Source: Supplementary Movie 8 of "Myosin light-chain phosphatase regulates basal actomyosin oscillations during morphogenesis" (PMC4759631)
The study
The authors film living egg chambers dissected from adult Drosophila ovaries and cultured in a dish. They study F-actin and non-muscle myosin-II at the basal side of the follicle cells, the epithelial monolayer that surrounds the germline, and test what a myosin phosphatase subunit does there.

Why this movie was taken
It belongs to the description of control (non-mutant) cells and uses one of several F-actin markers the authors compared. It shows a stage 10 control egg chamber expressing Moesin-GFP (green), which labels F-actin; brighter green means more marker. Single panel, focused on the basal surface, where follicle cells contain bundles of actin filaments. The general methods give confocal stacks of 11-12 slices (0.42 µm apart), shown as maximum projections, with one frame every 30 s; the file has 80 frames, so about 40 min if that interval applies. No clock or scale bar is visible in the frames supplied.

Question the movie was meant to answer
How does the basal F-actin signal in individual control follicle cells behave over time, as reported by Moesin-GFP?

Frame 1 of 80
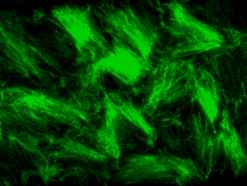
The basal surface of the follicular epithelium carries a contractile actin layer: each follicle cell lays parallel F-actin bundles against the basement membrane, anchored at their ends by integrin adhesions. In other work on stages 9 to 10, myosin-II pulls on these bundles in pulses lasting several minutes, out of step between neighbours. The bundles run mostly around the egg chamber's circumference, and their tension is thought to restrain its widening so that the growing egg elongates. Myosin phosphatase, which dephosphorylates the myosin regulatory light chain, should help each pulse relax. This control shows how basal F-actin behaves with that balance intact.

Here the cells already differ sharply. A few hold dense, compact masses of Moesin-GFP-labelled F-actin, most strikingly one near the centre, while neighbours have loose fans of separate filaments and others only a faint meshwork. Bundles are roughly aligned within a cell but differ in angle between cells, and several taper to a point, probably where they converge on adhesions. The densest cells may be caught near the peak of a contraction and the sparse ones between pulses, but stable differences in actin content or reporter level would look the same in a single frame. The brightest cells are saturated, hiding further increases there.

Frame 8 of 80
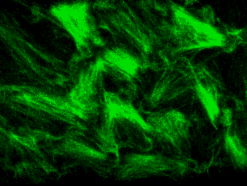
Individual follicle cells are loading and unloading their basal F-actin independently, over a few minutes if frames are 30 s apart. The cell on the lower-left flank of the central dense one builds a broad bundle array by about frame 5, then thins slightly. The central cell's own mass only later shrinks and resolves into separate filaments. To its right, a fan of bundles strengthens briefly until frame 3 and then fades, while a nearly empty cell just below starts filling with a fine meshwork around frame 6. The top central cell loses much of its signal as the upper-right cell fills in between its two arms.

Opposite changes in adjacent cells argue against bleaching or focus drift, and against fixed reporter levels as the main cause of the differences in frame 1. Probably each cell's Rho–ROCK and myosin activity drives filament assembly and bundling, with phosphatase helping release, but myosin is not labelled here. Many bundles keep their orientation as they fade, as if their anchorage persists.

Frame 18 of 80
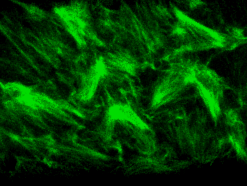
Individual follicle cells now appear to repeat the cycle. The fan-shaped cell right of the central mass, which peaked near frame 3, is sparse at frames 9–11, then reloads quickly from frame 12 to a dense array at 15 and has lost nearly half of that gain by 18. That puts its peaks about 12 frames apart, roughly 6 min at 30 s per frame, though one repeat cannot establish a regular period. The new bundles converge on the same lower-left point, so the cell probably reuses persistent adhesions.

One neighbour happens to move with it. The cell on the lower-left flank of the central mass compacts its loose array into a narrow band by 11–12, loads to a second peak at 15–16, about ten frames after its first, and thins by 18. Others keep their own timing: the central mass goes on dispersing, the upper-right cell stays full until about frame 14 and then empties between its arms, keeping the upper bundle, and the far-left cell loads from 14 to a peak near 17. The meshwork below the fan dissolves by about frame 13, then returns only as faint, separate filaments.

Myosin pulling could compact existing filaments, but the fan's refilling suggests that assembly or recruitment also contributes.

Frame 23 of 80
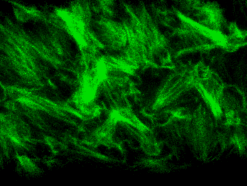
Neighbouring follicle cells are again trading states, some assembling basal F-actin while others disassemble it. The narrow, dense band left of centre thins slightly until about frame 20, then rebuilds quickly from 21 to 23, broadening mainly at its lower end while its upper end stays dense. This suggests that filaments are added or recruited locally rather than simply squeezed together, although without a membrane marker an adjoining cell could contribute.

The top central cell refills from frame 19 or 20 with fine, near-parallel filaments spread across its base, probably an early assembly stage before bundling. Meanwhile the far-left cell, loading earlier, unloads into a few separate bundles as the cell above it fills. The compact mass below the centre also shrinks to thinner strands.

The fan thins until about frame 21 and then holds a few bundles, so its release took about six frames, twice its three-frame loading. Slow unbundling or turnover after myosin activity falls could explain that, but phosphatase and myosin activity are not visible here.

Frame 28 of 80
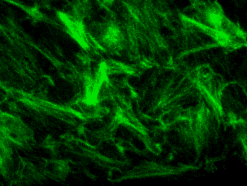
Follicle cells continue to load and release basal F-actin out of step, but one step must be set aside. Between frames 25 and 26 the signal drops by about a fifth across most of the tissue, filaments sharpen and a strip of cells appears at the lower edge, as expected if the focal plane moved.

Before that step, the dense band left of centre reaches another peak at frames 24–25, about nine frames after its last. Its fall coincides with the step; from 26 to 28 its F-actin holds steady while the broad lower part begins to open into strands with dense ends, so the end of this pulse is not shown. Dense ends would fit persistent anchorage, though adhesions are not labelled. After the step, the cell below and to the right of the fan quickly regains filaments by 28, while the fan stays sparse.

The top central cell does not bundle as I suggested. Its filaments thin from about frame 23 while a rounded haze gathers on their left at 24–25. Local myosin-driven gathering or new assembly could produce this, but it becomes a compact patch only at 26, so the change of depth probably contributes to that form.

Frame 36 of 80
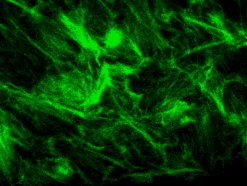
Several follicle cells begin another round of basal F-actin loading and release, again on separate schedules. The fan regains filaments from frame 29, peaks at 30–31 and is sparse again by 36. Its three peaks are about 12 and then 15 frames apart (roughly 6 and 7.5 min at 30 s per frame), close to the period of about 7 min reported for basal myosin (PMC5865161). This peak is clearly weaker than the last, partly perhaps because the change of focus lowered the signal.

As the fan fades, a dense patch gathers from 33 just below it, to the right of its convergence point and roughly where the fine meshwork of frames 6–10 lay. The fan keeps faint filaments of its own above the patch, so a neighbouring cell may be reloading rather than the fan contracting. The cell to the lower right peaks at 30–31, then empties.

The central band re-condenses modestly by 31–32 and then thins to narrow strands, keeping a dense upper end. Fine meshwork fills the area beside it by 35–36, either in a neighbour or as F-actin redistributed within the same cell. The rounded patch in the top central cell also becomes denser and sharper, so it is more than a brief fluctuation, though its depth remains uncertain.

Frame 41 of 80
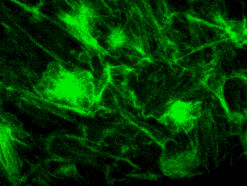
Two follicle cells now gather basal F-actin into dense, rounded masses rather than parallel bundles. The meshwork beside the central band brightens progressively from frame 37, mostly in its middle, and by 40–41 has a saturated core and a scalloped margin. Its footprint hardly shrinks, so assembly or recruitment probably contributes alongside any myosin-driven inward pull. The neighbouring band thins over the same frames, which fits redistribution within one cell or release in a separate one.

The patch just below the fan also condenses, especially from 39, into a compact mass with short filaments radiating outward, as if a contractile network were pulling from several directions. Bulging of the cell surface or rounding in culture could look similar in a projection.

The earlier rounded patch in the top central cell dims and loosens from about 39, so such masses can be reversible. Meanwhile, a cell at the lower edge fills with diffuse meshwork from about 39, while the far-left bundles remain dense, so timing stays cell-specific.

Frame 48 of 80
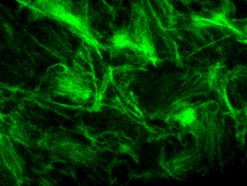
The follicle cells release the dense rounded masses as well as the parallel bundles, so rounding up F-actin is a reversible state here rather than a one-way collapse. The large mass left of centre stays saturated until about frame 43, then loosens steadily into a pale meshwork by 48. The neighbouring band gains no matching signal and only separates into thin strands, so net disassembly or unbundling probably matters more than transfer into that band. The mass below the fan peaks at 42–43 and shrinks more slowly, keeping a small dense core amid curved filaments.

The fan cell itself makes a weak repeat: fine filaments running to its old convergence point strengthen at 42–44, about 14 frames (7 min) after its last peak, and fade by 48. So its timing recurs although the amount of F-actin is now small.

The top central cell also reloads. Its rounded patch dims until 43 and recovers from 45, while filaments beside it thicken into a wedge tapering to one point; by 48 the two are joined by dense F-actin. Local assembly plus myosin pulling toward an adhesion could explain this, though neither is labelled. The diffuse meshwork at the lower edge also fades, while a lower-left cell fills with fine filaments.

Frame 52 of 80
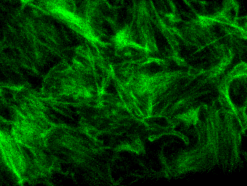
The fan cell, nearly empty at frame 48, probably reloads its basal F-actin, and the order is informative. Fine filaments cross its base by frames 49–50 and run to the same lower-left convergence point as the earlier fans. Only at 51–52 does F-actin gather on the left of this array, in what had been a dark gap, with a new bundle running down to that point. A sparse array thus precedes local concentration, as if assembly comes first and myosin-driven gathering follows, though further local assembly could also produce the patch. Without cell outlines, the gap could belong to an adjoining cell; I call the whole area the central cell from here on.

The rounded mass below it loses its saturated core and becomes a ragged triangle, so it too is reversible. Transfer between the two is not shown, and they may be separate cells.

The top central cell's reload was brief: its wedge thins from 49, leaving the rounded patch and a narrow bar. At the lower left, one cell keeps filling with filaments while bundles beside it thicken toward a tapered end. Simultaneous gains and losses again favour cell-specific control over a focus change.

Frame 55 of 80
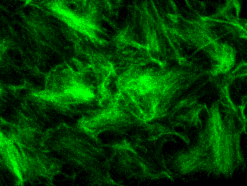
Several neighbouring follicle cells load basal F-actin together, while others unload. Left of centre, where the large rounded mass had dispersed by frame 48, the meshwork strengthens modestly at 53 and then concentrates into a dense wedge with a saturated blunt end at 54–55. The same region was last saturated around 41–43, so it probably repeats its cycle, but now produces a tapered array rather than a round mass. F-actin form may therefore vary between pulses within one cell, if this is the same cell.

The reloading central cell keeps its fan of fine filaments and brightens mainly in the middle, supporting the array-then-concentration order. Below it, a sparse area fills with a broad band. At the right, a curved, hollow strip fills into another rounded mass, and lower-right bundles thicken.

The top central patch, the ragged triangle and the lower-left filaments fade meanwhile, so a focus change is unlikely to explain it all. The overlap in loading may be chance or mechanical coupling.

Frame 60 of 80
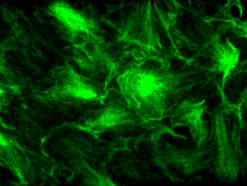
The central follicle cell completes the sequence it began around frame 49: its sparse basal filament array, already brightest in the middle at 55, condenses into a saturated, rounded core by 58–60. The right side of the fan and the bundles running to its lower convergence point thin meanwhile, leaving filaments radiating from the core. Loss at the edges with gain in the middle fits myosin pulling the network inward, though local assembly with peripheral turnover would look similar.

The mass at the right follows a similar course, becoming denser from 57 and drawing out a tapered tail below, perhaps toward an adhesion. The upper-left bundle thickens and its lower end fades, so it looks shorter by 60.

The wedge left of centre peaks around 56–58, then loses its tapered side first and keeps a bright blunt end, so release is uneven within the cell. The lower-left and lower-right bundles thin too, while a cell between the centre and the lower-right bundles loads from 58; timing remains cell-specific.

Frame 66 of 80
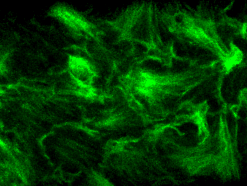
The central follicle cell now releases its condensed core. The core stays saturated, even broadening, until about frame 64, then loosens quickly by 66. Filaments on its right, thinned at 60, thicken from 62–63 and remain as the core fades, so the cell returns toward a parallel array. Relaxation of inward myosin pull or fresh assembly could explain this.

Left of centre, F-actin goes from spread to compact again: a diffuse meshwork appears above the old wedge at 61–62, then its right side clears as a dense patch gathers on the left from 63. Here the footprint shrinks, which favours contractile gathering more than the earlier large mass did, though peripheral disassembly remains possible. By 66 the patch and the wedge remnant enclose a sparse gap.

The upper-right cell loads within about three frames, its filaments converging on the persistent right-hand mass, probably near a shared anchorage; it does so although the tissue's upper edge is dimming overall. The thinning of the upper-left bundle and the filling of a lower-right array are less secure, because signal falls along the whole upper edge and rises along the lower one, as if the egg chamber were slowly rolling.

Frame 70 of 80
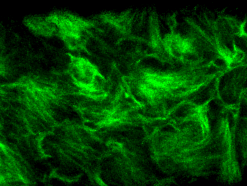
The central follicle cell starts a new round of F-actin loading before its last one has fully cleared. Its core keeps loosening until frame 68, then the whole base brightens from 69 to 70 as near-parallel filaments reaching to the right. Fresh assembly or bundling is likelier than the core merely spreading, because signal rises across most of the array.

Above it, a nearly empty area beside a curved filament gains a faint haze at 68 and a dense, rounded patch by 70. No clear parallel array comes first, so the array-then-concentration order I inferred earlier is not general. The upper-right cell's array thins over the same frames, so F-actin could be redistributing if both belong to one cell; without a membrane marker this is open. The persistent right-hand mass also shrinks and hollows.

The upper-left bundle widens and gains a lobe alongside it from 68, and a left-hand cell fills with filaments. A lower-central patch rises by 68 and fades by 70, so loading and release remain cell-specific.

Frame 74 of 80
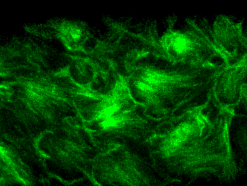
Four neighbouring follicle cells concentrate basal F-actin while the patch left of centre releases its own. In the central cell, filaments reaching to the right thin as two dense stripes build at the left end by 73–74. Just below and to its left, a spread array gathers into a saturated core from 71 to 73, and in the lower-right cell a fine, curved meshwork sharpens into an oblique band. These again show a sparse array preceding concentration, as expected if myosin gathers existing filaments, although local assembly with peripheral turnover fits too. The rounded patch above the central cell also gains a saturated core by 72.

The patch left of centre empties from its middle after 71, leaving a thin ring with short outward spikes. Rim F-actin therefore outlasts the interior, perhaps held by cortical or adhesion-linked filaments, though the ring may lie around a bulge at another depth.

At the right, the persistent mass loosens into strands as a hollow cell below it and one above fill with fine filaments from 73, so release and loading still run side by side.

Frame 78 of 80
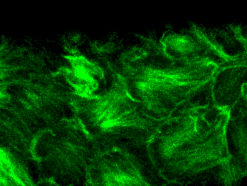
The F-actin ring left of centre reloads from the inside. Its interior gains a haze at frames 75–76, brightens sharply at 77 and has a saturated core by 78, while the spiky outline stays much the same size. Assembly or recruitment inside a persistent rim therefore explains this better than contraction of the rim alone. The rim may act as a lasting scaffold for the next pulse, though a contribution from another depth remains possible.

The cells that had concentrated their F-actin now mostly relax. The array below and left of the central cell stays dense until 76, then opens into radiating filaments with a small dense lower end. The central cell trades its two stripes for long strands reaching right, and the lower-right band spreads into a paler parallel array, as expected if inward myosin pull falls. The right-hand hollow cell loses its brief filling but keeps its rim.

Changes at the two edges of the tissue are not secure: the upper edge goes dark while bundles at the lower left and lower centre strengthen, a one-sided pattern that a slow roll of the egg chamber would produce. The ring brightens near the dimming side, so simple loss of focus does not explain it, but a roll could bring another depth of that cell into view.

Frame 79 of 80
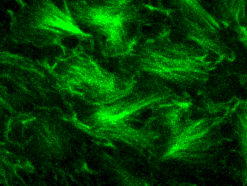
Most of the change in this single step cannot be read as follicle-cell behaviour. The whole field changes at once: the empty margin above the tissue fills with F-actin, while the dense bundles at the lower left and lower centre and the hollow right-hand rim vanish. A refocus, a roll of the egg chamber or a break in the recording is likelier than every cell switching together.

The new layout resembles the last one only about as much as views some 20 frames (10 min) apart do here, so individual cells cannot be matched with confidence. A cell near the centre carries long, near-parallel filaments and an array below and left of it has a dense left end, as before the jump, but these may or may not be the same cells. Where the spiky mass lay left of centre there is now a paler filament array. Because that mass could have been at another depth, its disappearance is not evidence of rapid release, and my idea of its rim as a lasting scaffold is weakened.

Dense F-actin in the upper cells, including a wedge tapering to a point, shows that the earlier fading there was probably largely drift.

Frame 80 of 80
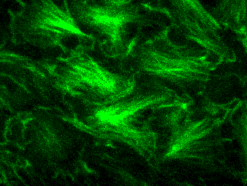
Individual follicle cells go on concentrating and thinning basal F-actin separately in this last step. Below and left of the central cell, the array's dense left end broadens into a larger saturated core that extends into the start of its right-reaching arm, and filaments running down and right from it strengthen too. With no matching loss elsewhere in the array, assembly or recruitment probably contributes more than gathering by myosin. The array left of centre brightens too, mainly at its lower-right end. The top central mass loses its lower arm and the lower-right fan thins slightly. One step cannot show whether these changes last.

The layout matches frame 79, so the earlier jump was a lasting change of view rather than one faulty frame.

Up to that jump, the control cells repeatedly loaded and released F-actin over minutes, in both parallel and rounded forms and mostly out of step. In the cells that can be followed, peaks recur about 9 to 17 frames apart (roughly 4.5 to 8.5 min). Myosin and its phosphatase remain inferred drivers, since only F-actin is labelled.

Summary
Follicle cells anchor F-actin bundles at their base. In other work, integrin adhesions support these bundles, myosin-II loads on them in pulses of about 7 min, and local enrichment of myosin phosphatase ends each pulse (PMC5399299, PMC5865161). Here, assuming 30 s per frame, individual cells repeatedly gain and lose basal F-actin over minutes, mostly out of step with their neighbours. A fan-shaped array peaks near frames 3, 15 and 30–31 (about 1, 7 and 15 min) and weakly at 43–44, re-forming toward the same point. F-actin also gathers into compact, rounded masses that later loosen: one left of centre is saturated at frames 41–43 (20–21 min) and pale meshwork by 48. The central cell, probably the same cell as the fan, shows the fullest sequence: fine filaments from 49 (24 min), a dense core at 58–60, release by 68 and reloading at 69–70. From 55 to 60 total signal there hardly changes while the core grows and the edges thin, which fits gathering, although saturation hides part of the core. A probable refocus at 25–26, a slow roll in the last third and a change of view at 79 disturb the record.

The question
The movie answers this largely. Basal Moesin-GFP signal in control cells rises and falls repeatedly. The fan supports this best, with intervals of about 12, 15 and 13–14 frames (6 to 7.5 min). The dense band beside the early central mass peaks at about 6, 15–16 and 24–25 (near 5 min), and other areas recur at up to about 17 frames (8.5 min). So the pulses share a time scale but not a common clock, and their strength varies widely. Most cells are out of step, though the fan and band coincide at 15–16. Opposite changes in neighbours, as in 1–8 and 49–52, argue against bleaching or focus as the general cause. Saturation, drift, missing cell outlines and projected depth prevent reliable amplitudes, and frames 79–80 cannot be joined to earlier traces. One egg chamber without labelled myosin cannot establish the driver; in the same paper's control film with both labelled, F-actin and myosin rise and fall together.

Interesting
First, F-actin forms rounded masses, and one left of centre becomes a spiky ring (frame 74) that refills from inside (77–78). Compact masses also recur in the paper's Utrophin-GFP control film, so they are not peculiar to Moesin-GFP. They could be an isotropic contractile state, a bulging cell surface or an effect of culture. I am confident of the shapes, but not of their depth or cause. Membrane and myosin markers with unprojected stacks would test this.

Second, sparse arrays often precede dense concentrations (49–60, 71–73), suggesting assembly before contractile gathering. Confidence is moderate, because a patch at 68–70 appears without a clear array. Photoactivated actin with a myosin marker, with and without ROCK inhibition, would separate assembly from movement. In other work myosin pulses continue when contraction is blocked (PMC5865161), so gathering may be an output of the rhythm rather than its cause.

Third, the fan cell reuses one convergence point through several loadings (3, 15, 30, 43, 52), so a lasting adhesion may set each pulse's orientation. Confidence is moderate for reuse and low for adhesion. Actomyosin detached from the matrix in integrin mutant cells still contracts in an oscillatory way (PMC7263567), so adhesion would guide the bundles rather than create the pulse. Imaging tagged integrin or talin, and reducing talin in mosaic cells, would test this.

